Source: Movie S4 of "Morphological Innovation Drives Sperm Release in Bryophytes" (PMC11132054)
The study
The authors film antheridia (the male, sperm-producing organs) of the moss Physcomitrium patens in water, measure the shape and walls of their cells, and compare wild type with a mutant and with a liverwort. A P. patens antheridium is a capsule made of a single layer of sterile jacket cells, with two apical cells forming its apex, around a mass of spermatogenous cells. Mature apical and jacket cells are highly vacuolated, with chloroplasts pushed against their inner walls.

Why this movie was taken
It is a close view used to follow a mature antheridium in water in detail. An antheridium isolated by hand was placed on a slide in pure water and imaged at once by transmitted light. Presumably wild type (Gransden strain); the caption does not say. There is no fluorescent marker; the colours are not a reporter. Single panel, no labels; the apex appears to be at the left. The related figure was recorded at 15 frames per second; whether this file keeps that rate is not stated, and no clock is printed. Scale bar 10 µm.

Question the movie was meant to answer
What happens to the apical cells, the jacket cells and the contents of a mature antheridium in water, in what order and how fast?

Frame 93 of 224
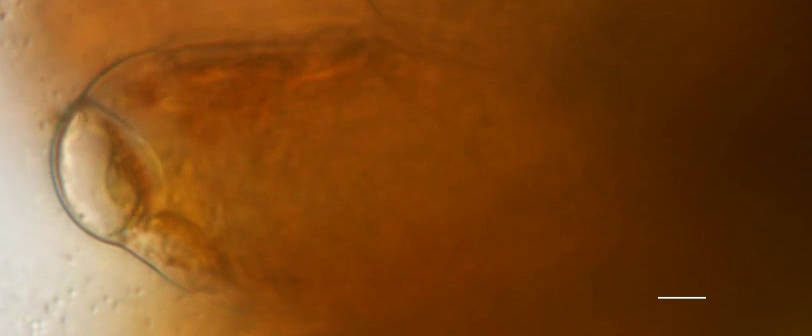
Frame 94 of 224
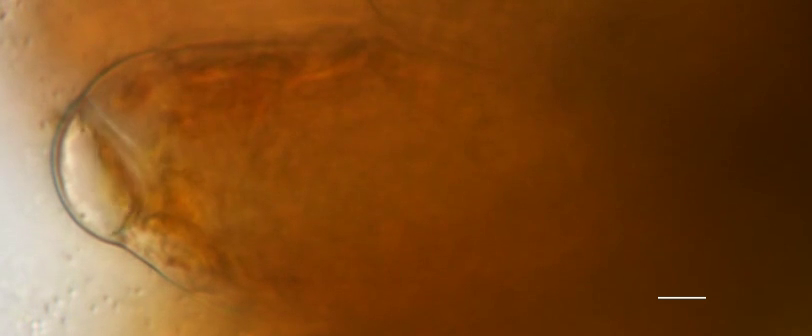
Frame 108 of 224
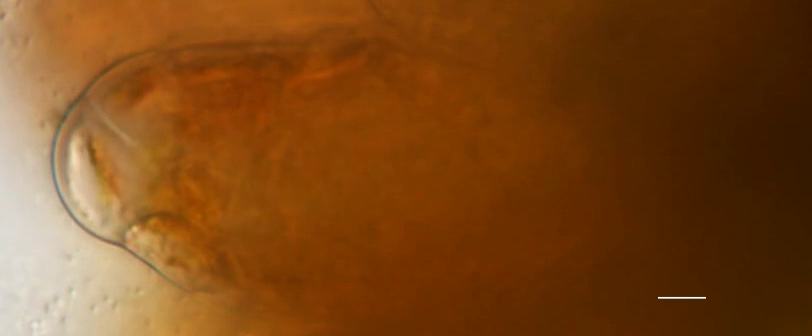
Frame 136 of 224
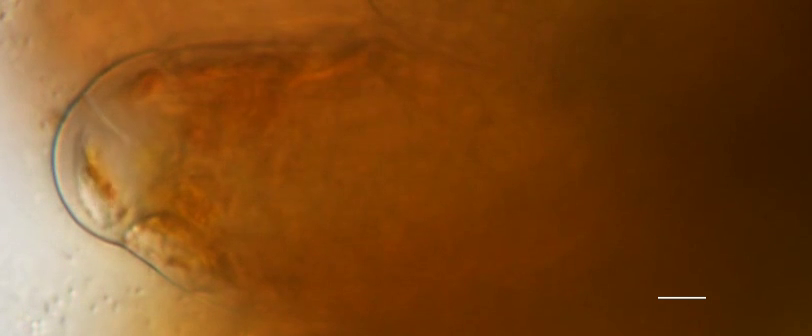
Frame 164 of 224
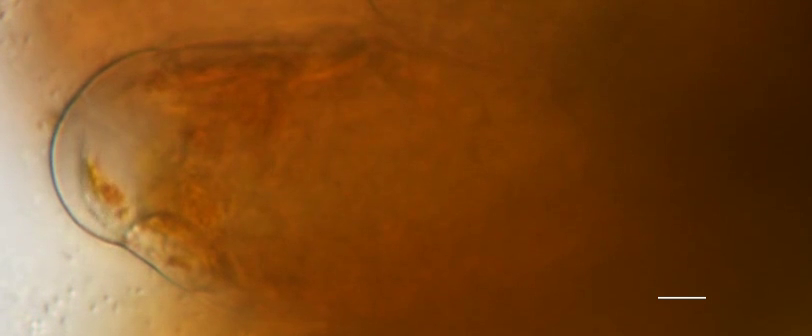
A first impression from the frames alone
The failed apical cell keeps a smooth-edged vacuole that shrinks gradually and pulls off the outer wall, resembling plasmolysis although the organ is in pure water. Seen: the partition straightens and turgor is lost in one frame (93-94). The clear vacuolar space keeps a smooth boundary, contains dark specks, and shrinks progressively through about frame 153, while hazy fluid fills the space between it and the wall. Known: pure water cannot shrink an intact protoplast, but a solute-rich bath can, and plant membranes can pass water on a seconds scale. Inference: the inner wall may have failed first, exposing a still-enclosed protoplast or vacuole to concentrated capsule fluid that draws water out. The notes favour a leak. The osmotic reading would mean the capsule holds hyperosmotic fluid, and would separate wall failure from membrane failure.

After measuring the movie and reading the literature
Burst moss cell's sac shrinks gradually off its wall
After the inner wall of a moss antheridium's tip cell gives way in a single video frame, its clear vacuole keeps a partly sharp edge and deflates over about two to three seconds, pulling away from the outer wall; whether it leaks or loses water by osmosis was not tested.

The cause of this shrinkage was not tested: that needs a vacuole dye, membrane labels and the osmolality of the chamber fluid. What follows rests on one antheridium.

In water, its two apical cells fail one after the other, at frames 50 and 94, and the organ bursts at 194. These intervals match the times printed in Fig 2, fixing the file at 15 frames/s. The question is what happens to the larger cell between its failure and the burst.

The first reader saw it correctly. In one frame the inner partition snaps straight and the cell outline loses roughly a third of its area (single hand-drawn outlines). The clear lumen that remains then deflates gradually. Its outer edge, steady against the wall until frame 93, leaves the wall and travels about 3.5 um by frame 140, while the chloroplast side moves the opposite way, so the sac closes from both sides. Its area decays with a time constant near 1.6 s, although its lower end blurs and is poorly outlined. The upper edge is smooth until about frame 128 and then folds. In the smaller cell the outer edge also leaves the wall from its own failure frame, 2 of 2 cells, but its inner edge could not be tracked. The apex swells outward only from about frame 160, when deflation is nearly over. Steady edges before failure and still features elsewhere argue against drift or refocusing.

A plasmolysis-like look does not prove plasmolysis. The sharp edge, retained specks and stable colour count against a wide-open tear, yet a sac with a small hole would look the same. I favour a breached protoplast that goes on emptying toward the chamber: the first loss takes one frame, and the lower inner end of the lumen soon loses definition. In the paper's 30% sucrose treatment these cells look full at 10-15 s and plasmolysis is shown only after minutes, though the intact outer wall may slow that. By my estimate osmosis at this speed needs a permeability near 150 um/s at a 0.5 Osm difference, high but not impossible.

Movie 1 shows smooth sacs off the wall in another antheridium, one collapsing later in abrupt steps rather than smoothly, but its failure was not filmed. Neither other movie opened shows the event.

The source paper reports the ruptures and the influx but neither describes nor plots the gradual deflation. It is a small kinetic detail of a reported event.

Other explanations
OSMOTIC WATER LOSS BY AN INTACT SAC IN CONCENTRATED CHAMBER FLUID (about 20%). For: sharp edge, detachment, retained specks, stable colour. My estimate: about 85 um2/s over a perimeter of about 60 um is about 1.4 um/s; a 0.5 Osm difference then needs a permeability near 150 um/s, about ten times the lily pollen plasmalemma value of 13 um/s (abstract); aquaporin-rich membranes may be higher (established knowledge). Against: the slow 30% sucrose response. Untested: chamber osmolality.
SWELLING OF A WALL OR MUCILAGE LAYER PUSHING THE SAC INWARD (about 12%). For: an even band opens between wall and sac, with a smooth edge that persists after the lumen is gone. Against: the chloroplast side moves outward at the same time, and the apex does not swell until about frame 160. Untested: any wall or mucilage stain.
OPTICAL OR FOCUS EFFECT, SPLICE OR DRIFT (about 8%). Against: onset at the failure frame in 2 of 2 cells; features in rows 240-255 stay still; edges steady before. Projection through depth could still exaggerate the area loss.

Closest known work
PMC11132054 (source; opened) is nearest: same movie and event; reports inner-wall rupture and influx. Left as new: the residual lumen keeps an edge and deflates over seconds, leaving the outer wall, before the apex swells. PMC7238208 (opened passages): P. patens protonema plasmolysis in 0.8 M mannitol; same retraction and concave detachment, but external osmoticum, intact walls, images at 6 and 12 min. PMC4844282 (search abstract only): general plasmolysis, vacuole-driven and reversible. PMC3830494 (search abstract only): lily pollen plasmalemma permeability from plasmolysis rate. PMC5024706 (searched inside, no passage matched): beet vacuole volume dynamics; no number used. PMC5424408 (abstract only): P. patens sperm microscopy, not this process.

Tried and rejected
Cell 1 inner edge: tracker jumps between features, so only its outer edge is used. Row-wise inner edge at rows 200-210: locked onto other features. Outer-wall tracing: jumps before frame 160, so an apparent inward shift of 1-3 px after 93 is not relied on. Speck concentration as a test of membrane retention: rises then falls, edge-confounded. Movie 1's right-hand sac as a sealed-sac test: it persists after the burst and collapses in steps at frames 43 and 79 (local difference 8.3 and 9.6, background 1.7 and 2.9), with plateaus between; this differs from the smooth decay in Movie 4, and whether that cell's inner wall was broken, or the file edited or unevenly sampled, is unknown, so it is not counted for or against.

